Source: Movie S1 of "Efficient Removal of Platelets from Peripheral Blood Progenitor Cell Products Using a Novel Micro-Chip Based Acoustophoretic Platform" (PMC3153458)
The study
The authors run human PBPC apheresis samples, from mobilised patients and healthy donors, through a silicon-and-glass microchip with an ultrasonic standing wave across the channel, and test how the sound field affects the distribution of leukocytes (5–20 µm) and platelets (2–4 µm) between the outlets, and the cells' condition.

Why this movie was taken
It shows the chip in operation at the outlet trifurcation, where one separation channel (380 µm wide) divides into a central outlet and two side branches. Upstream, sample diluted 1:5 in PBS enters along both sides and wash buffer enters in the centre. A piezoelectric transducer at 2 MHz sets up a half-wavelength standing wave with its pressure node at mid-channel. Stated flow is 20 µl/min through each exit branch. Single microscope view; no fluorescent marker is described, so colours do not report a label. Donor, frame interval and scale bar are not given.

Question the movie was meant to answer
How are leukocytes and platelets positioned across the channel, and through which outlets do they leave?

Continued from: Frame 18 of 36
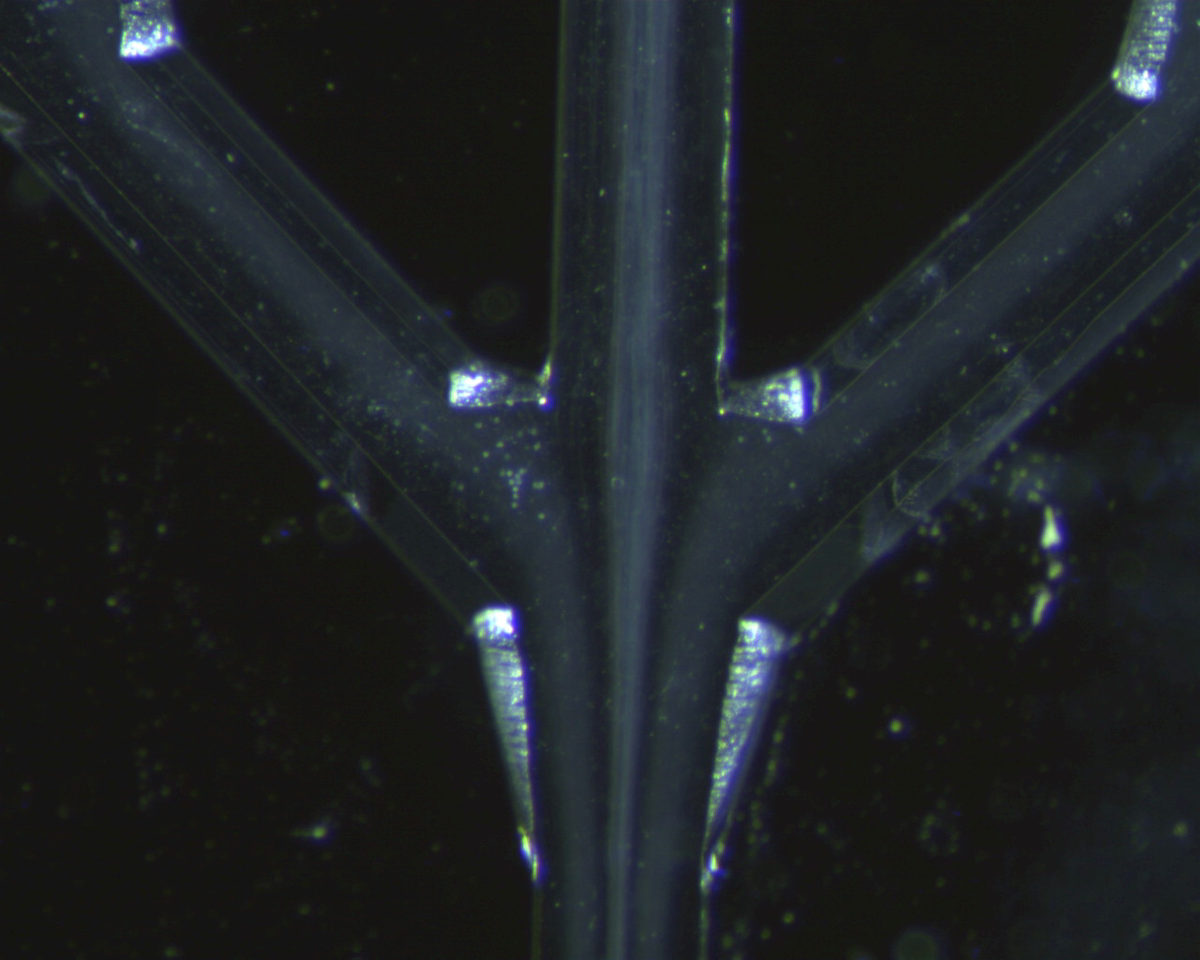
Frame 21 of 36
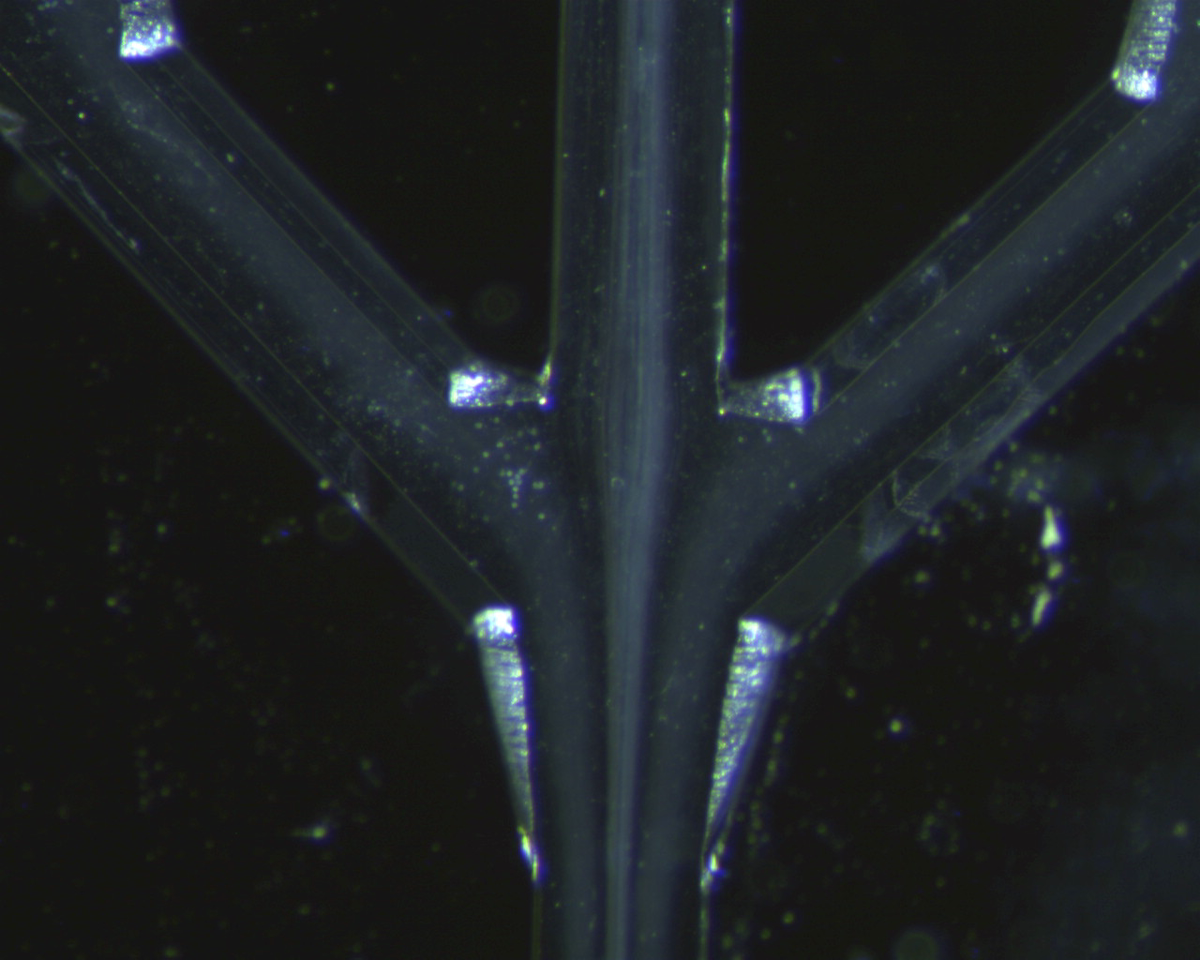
The sorting holds: the focused cells, probably mostly leukocytes, still leave centrally, and the lateral streams, probably platelet-rich, still enter both side branches. Since the last note another faint haze, probably platelets from the lateral streams' inner edges, has entered along both walls of the central outlet. The midline stream now breaks into more distinct streaks in the outlet, with a few faint ones along its edges. These edge streaks come and go between frames and stay within the central outlet, so they do not show loss of focusing.

Each fine streak is probably one cell, or a few in file, blurred along its path. At the stated flow and my guessed depth of 150 µm, mean speed upstream would be near 18 mm/s, enough to smear a cell over hundreds of micrometres in a 20 ms exposure. Edge streaks could be cells that had not quite reached the node, such as small lymphocytes, large platelets or cells that passed through faster mid-depth fluid. The force also weakens near the node, so some spread is expected. The frames cannot separate these possibilities.

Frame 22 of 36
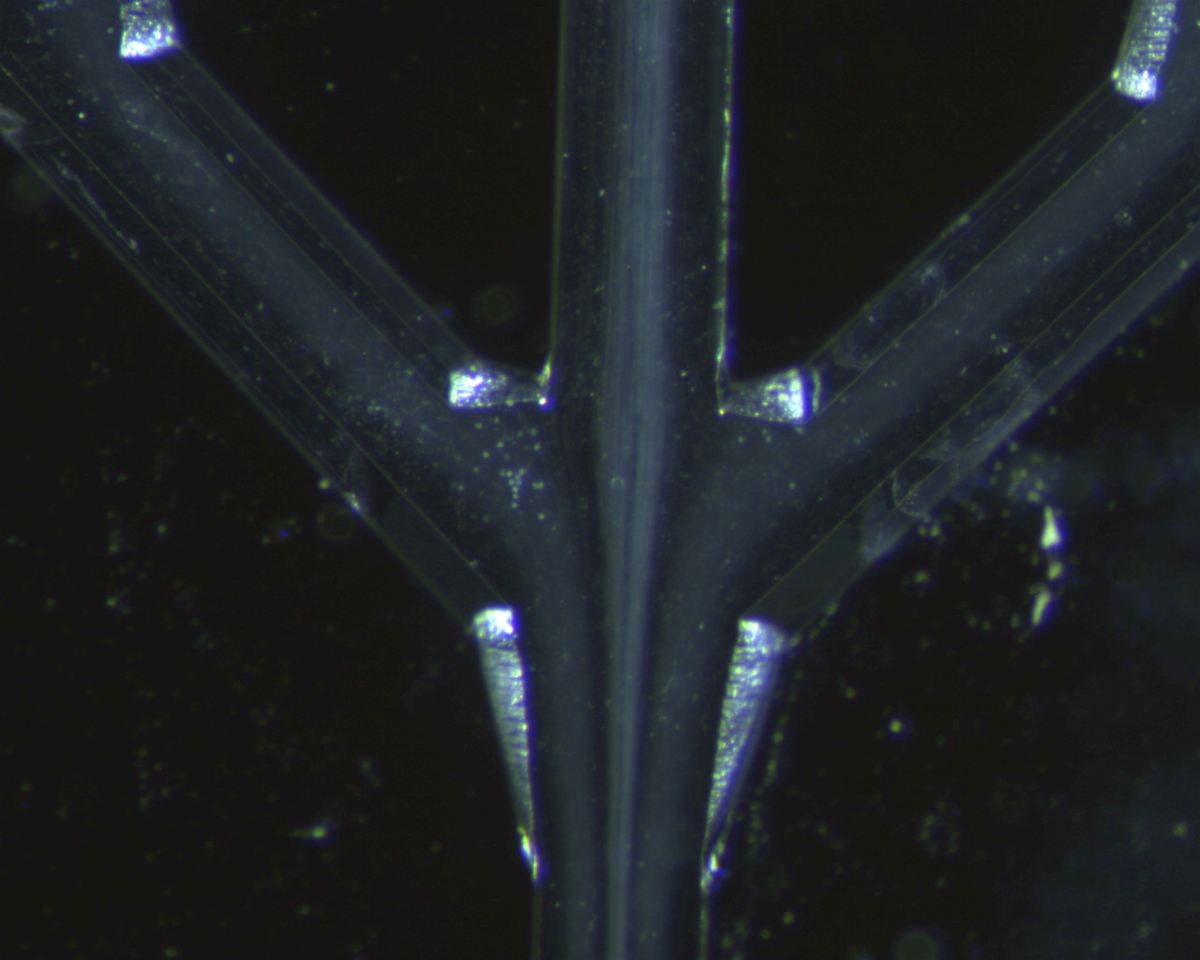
The sorting did not visibly change: the focused cells, probably mostly leukocytes, still leave centrally, and the lateral streams, probably platelet-rich, still enter both side branches across open cell-poor gaps. The faint streaks along the midline stream's edges have softened and its core looks more even, without a clear change in overall width. That fits edge streaks made by a few passing cells better than a lasting spread away from the node.

The stream's centre stays put while its fine streaks change, as expected if channel geometry fixes the node. At 2 MHz, half a wavelength in a water-like fluid is about 375 µm, close to the 380 µm channel width, so the node should sit at mid-channel whichever cells arrive. Cell supply would then alter the stream's texture more than its position. The Y-shaped cluster and ring-shaped object are again unmoved.

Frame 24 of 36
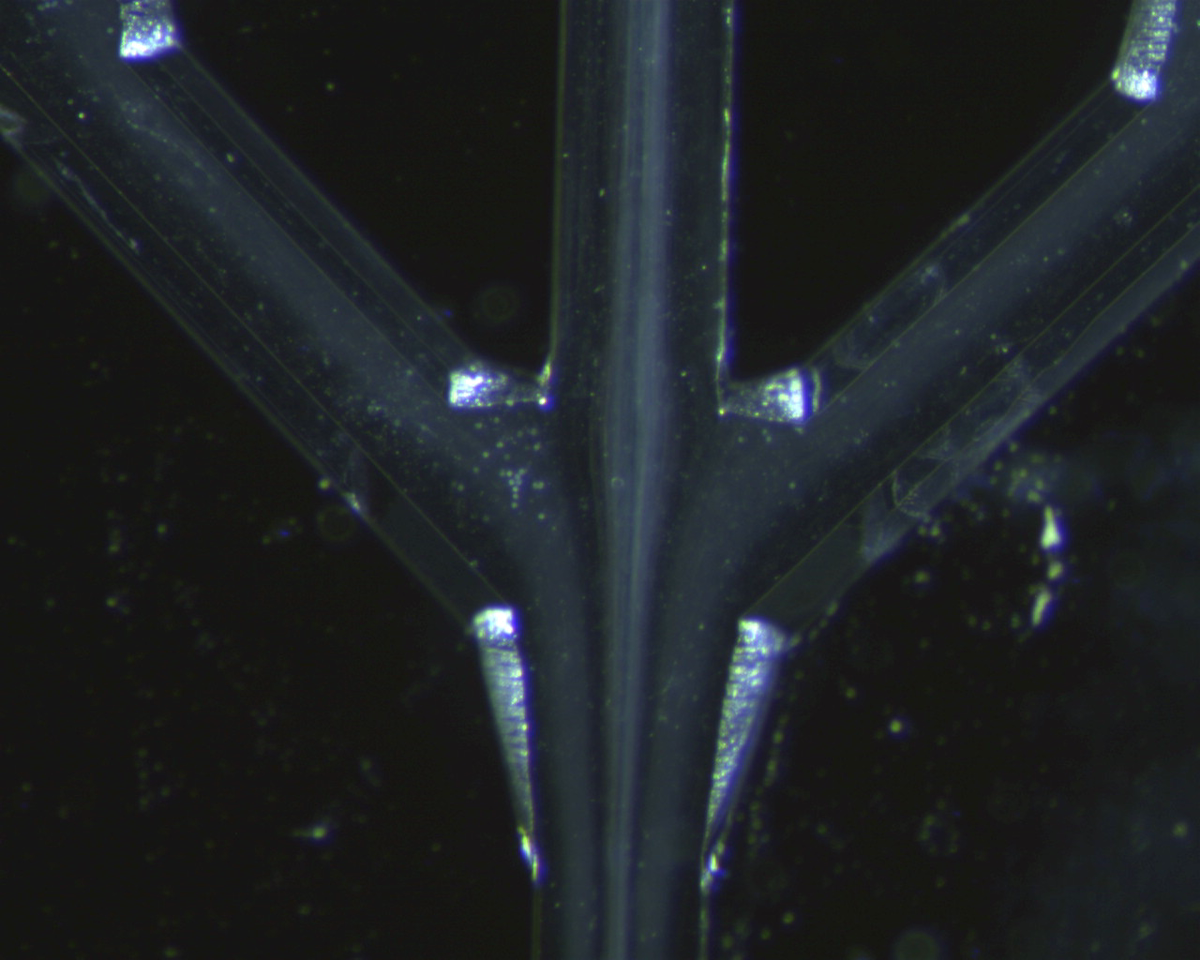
The focused cells, probably mostly leukocytes, still leave centrally, and the lateral streams, probably platelet-rich, still enter both side branches, but the central outlet is receiving other cells as well. The haze along both of its walls is now as strong as at any time so far, after being nearly absent two frames earlier. It probably comes from the inner edges of the lateral streams, so some platelets are probably being collected with the leukocytes. The midline stream stays in place and is not clearly more or less streaked than before, so the node itself seems unchanged.

The fluid between the streams also carries single cells. Clear thin streaks run beside the left edge of the midline stream and continue into the central outlet. They may be cells that migrated too slowly to join the core, such as small lymphocytes, red cells or large platelets. Haze and streaks both suggest modest numbers, but scattered light cannot give a count.

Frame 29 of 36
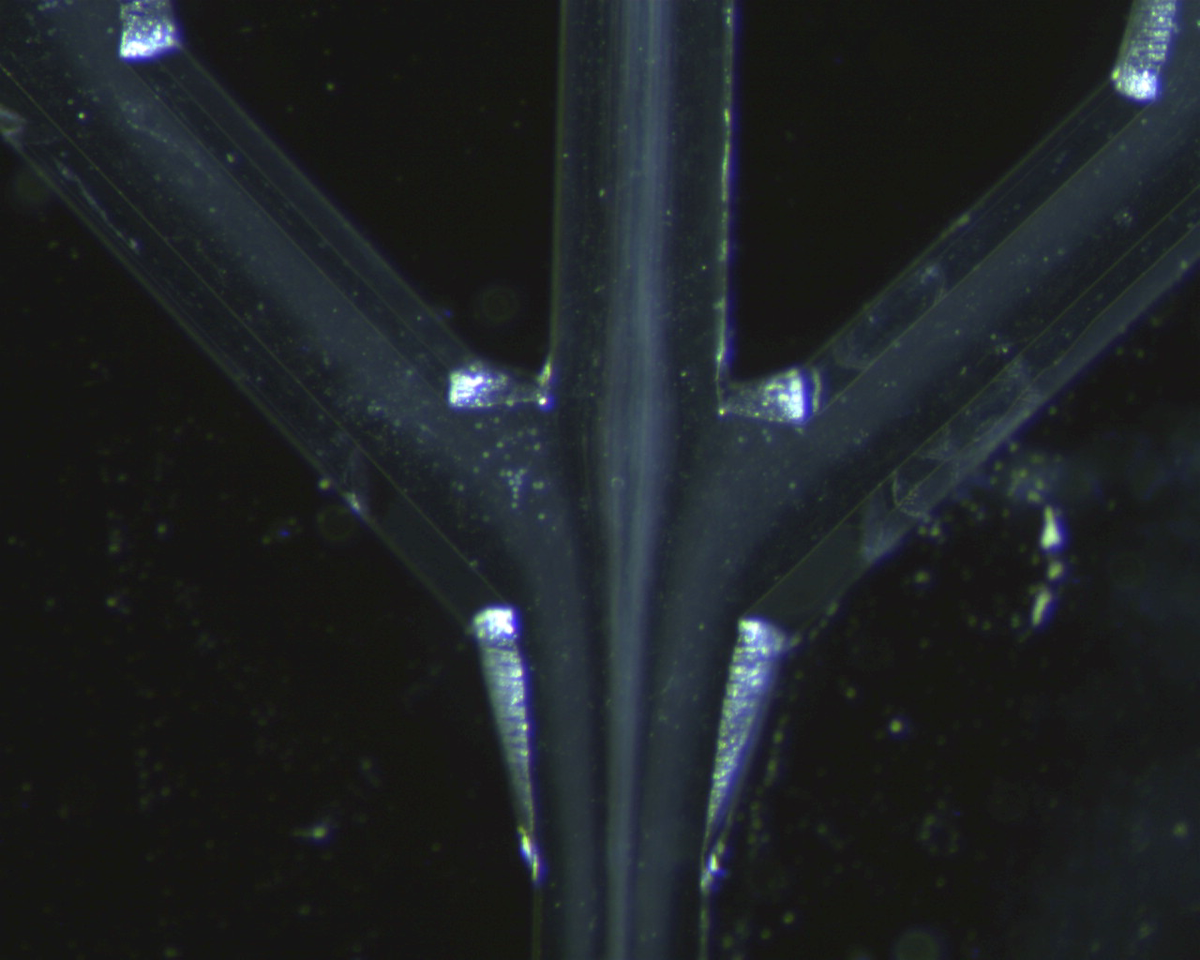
The focused cells, probably mostly leukocytes, still leave centrally, and the lateral streams, probably platelet-rich, still enter both side branches. Thin streaks beside the left edge of the midline stream have come and gone over this interval, and at the junction they are again as clear as they have been. A faint haze also runs along both walls of the central outlet. Single stray cells and a little of the lateral streams' inner edges, probably platelets, are therefore leaving with the focused cells. Both vary from frame to frame, so this looks like intermittent carry-over and not a collapse of the sorting.

The texture of the streams gives modest support to their identities. The midline stream flickers in coarse streaks, as expected if fairly few, strongly scattering cells pass at any moment. The lateral streams are much smoother and dimmer, as expected from many small, weak scatterers averaging out, and platelets usually outnumber leukocytes in apheresis products. However, lateral cells spread through the channel depth and out of focus could also look smooth, so texture cannot replace a label or a count from each outlet.

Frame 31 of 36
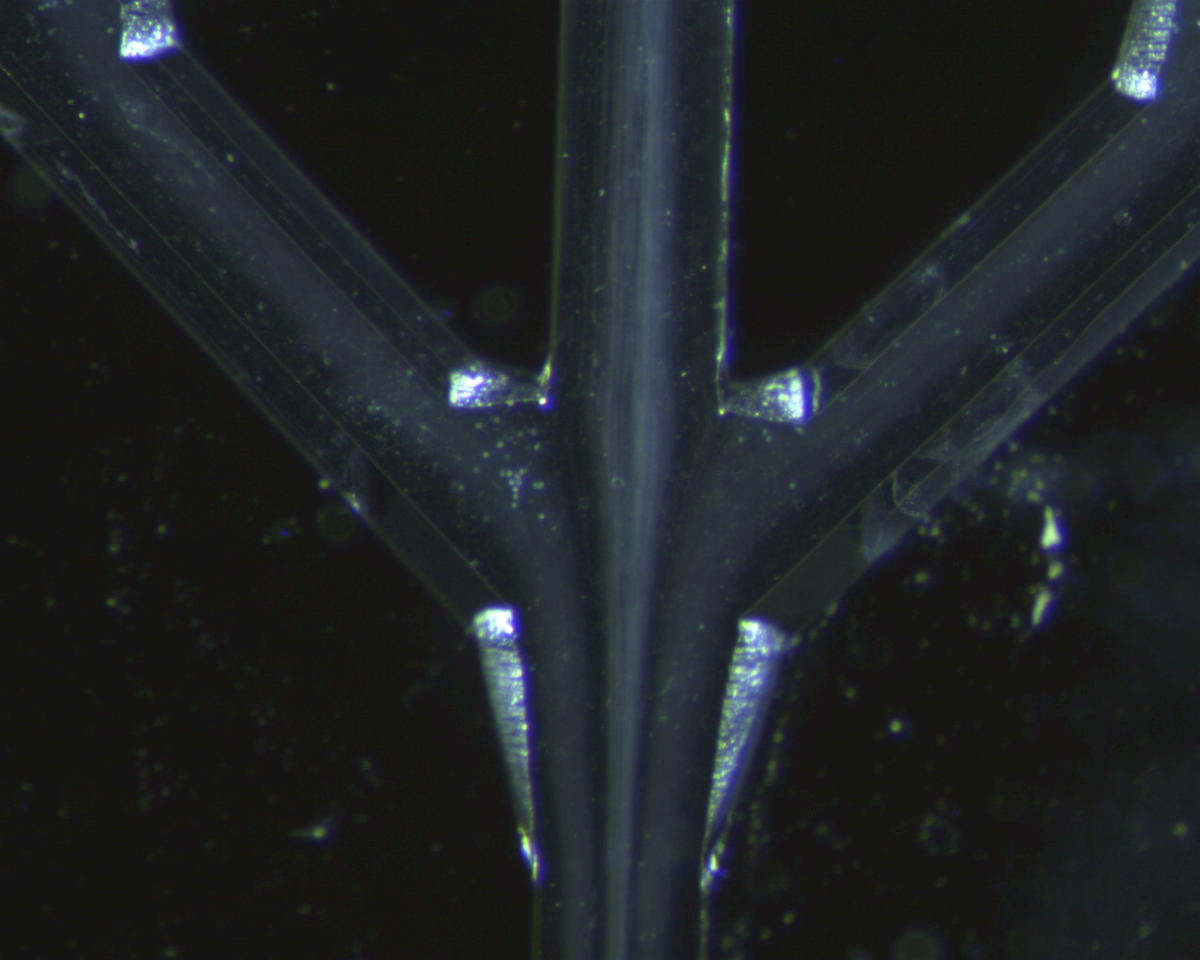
The sorting persists: the focused cells, probably mostly leukocytes, still leave centrally, and the lateral streams, probably platelet-rich, still enter both side branches. The midline stream in the central outlet has brightened slowly since the start, by roughly a fifth or more above the fluid beside it, while the fixed walls have not changed. More focused cells are therefore probably passing; the lateral streams have brightened less. Faint streaks lie along the left edge of the midline stream, so it looks slightly broader on that side at the junction. Similar streaks appeared and faded earlier, which again points to intermittent passing cells with no lasting loss of focusing.

Those stray paths are easier to see on the left than on the right. If this bias is real, the left sample stream may deliver more late-focusing cells, or the two side flows may differ slightly; uneven illumination could also produce it. Residual red cells are another candidate for the strays. Their volume, near 90 fl, is about ten times a platelet's, and in PBS their acoustic mobility overlaps that of leukocytes [PMC5719459], so they too should leave centrally. Scattered light cannot distinguish them here.

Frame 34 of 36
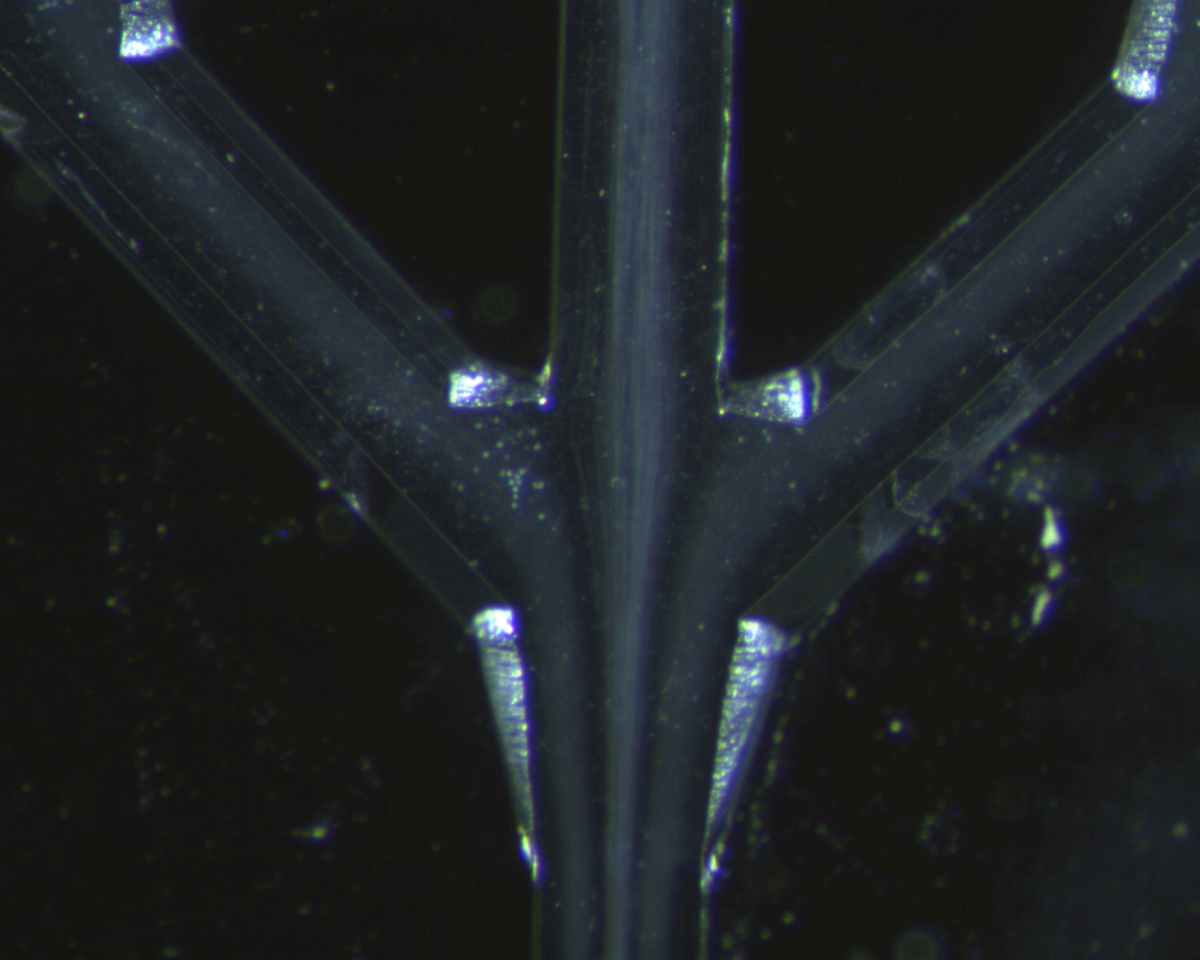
The sorting did not visibly change: the focused cells, probably mostly leukocytes, still leave centrally, and the lateral streams, probably platelet-rich, still enter both side branches. The midline stream has lost its brighter core and now carries several fine streaks of similar strength, which fits varying cell supply, since it stays narrow upstream. A few faint streaks also run in the left cell-poor gap, away from the stream's edge, and pass into the central outlet. Cells on such paths may be platelets from the inner margin of the lateral stream, but the streaks are close to the limit of detection.

Because the leukocytes cross into wash buffer, they probably also leave much of the donor's plasma behind. Sound barely moves dissolved proteins, and albumin diffuses only about 10 µm in a second, so most plasma protein should exit sideways with the platelets. Plasma does not show here, so this remains an inference.

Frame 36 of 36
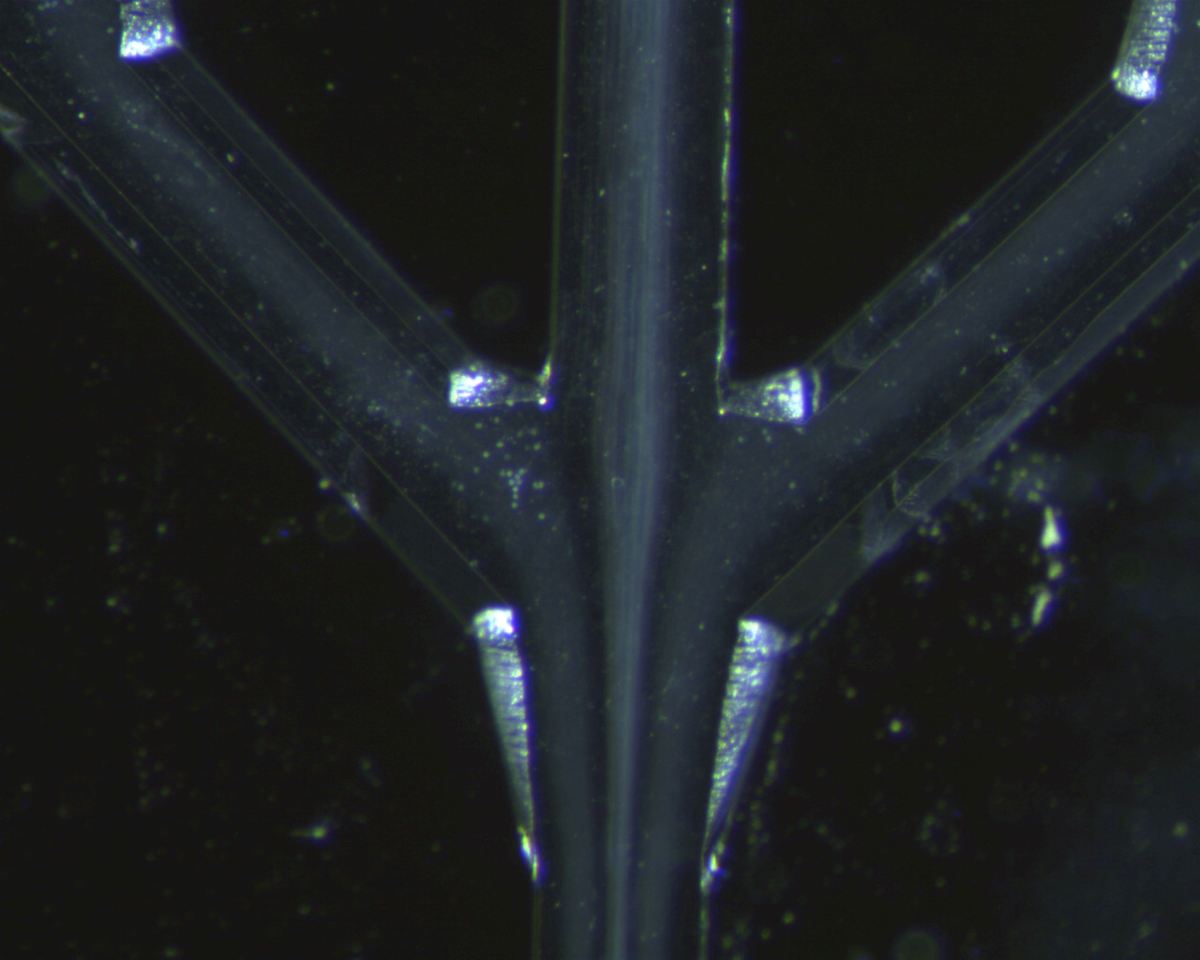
The sorting keeps the pattern it began with: the focused cells, probably mostly leukocytes, leave centrally, while the lateral streams, probably platelet-rich, enter both side branches. The strips along the central outlet's walls are again almost free of haze, so few lateral cells are being carried over at this moment. The midline stream looks broader on its left at the junction, with a faint streaked shoulder beside a brighter core, while the separate streaks in the left cell-poor gap have faded. Similar left-sided streaks came and went before, so passing late-focusing cells remain the likeliest explanation.

Across the movie, cells that entered at the sides leave mid-channel, so something moved them across the flow upstream. Acoustic force is the obvious cause, although the movie includes no sound-off comparison. CD34-positive progenitors, being leukocyte-sized, should follow the central path. The product would then be depleted of platelets but probably not free of them, given the repeated haze. Outlet counts would be needed to establish purity and recovery, and viability assays to judge cell condition; scattered light shows neither.

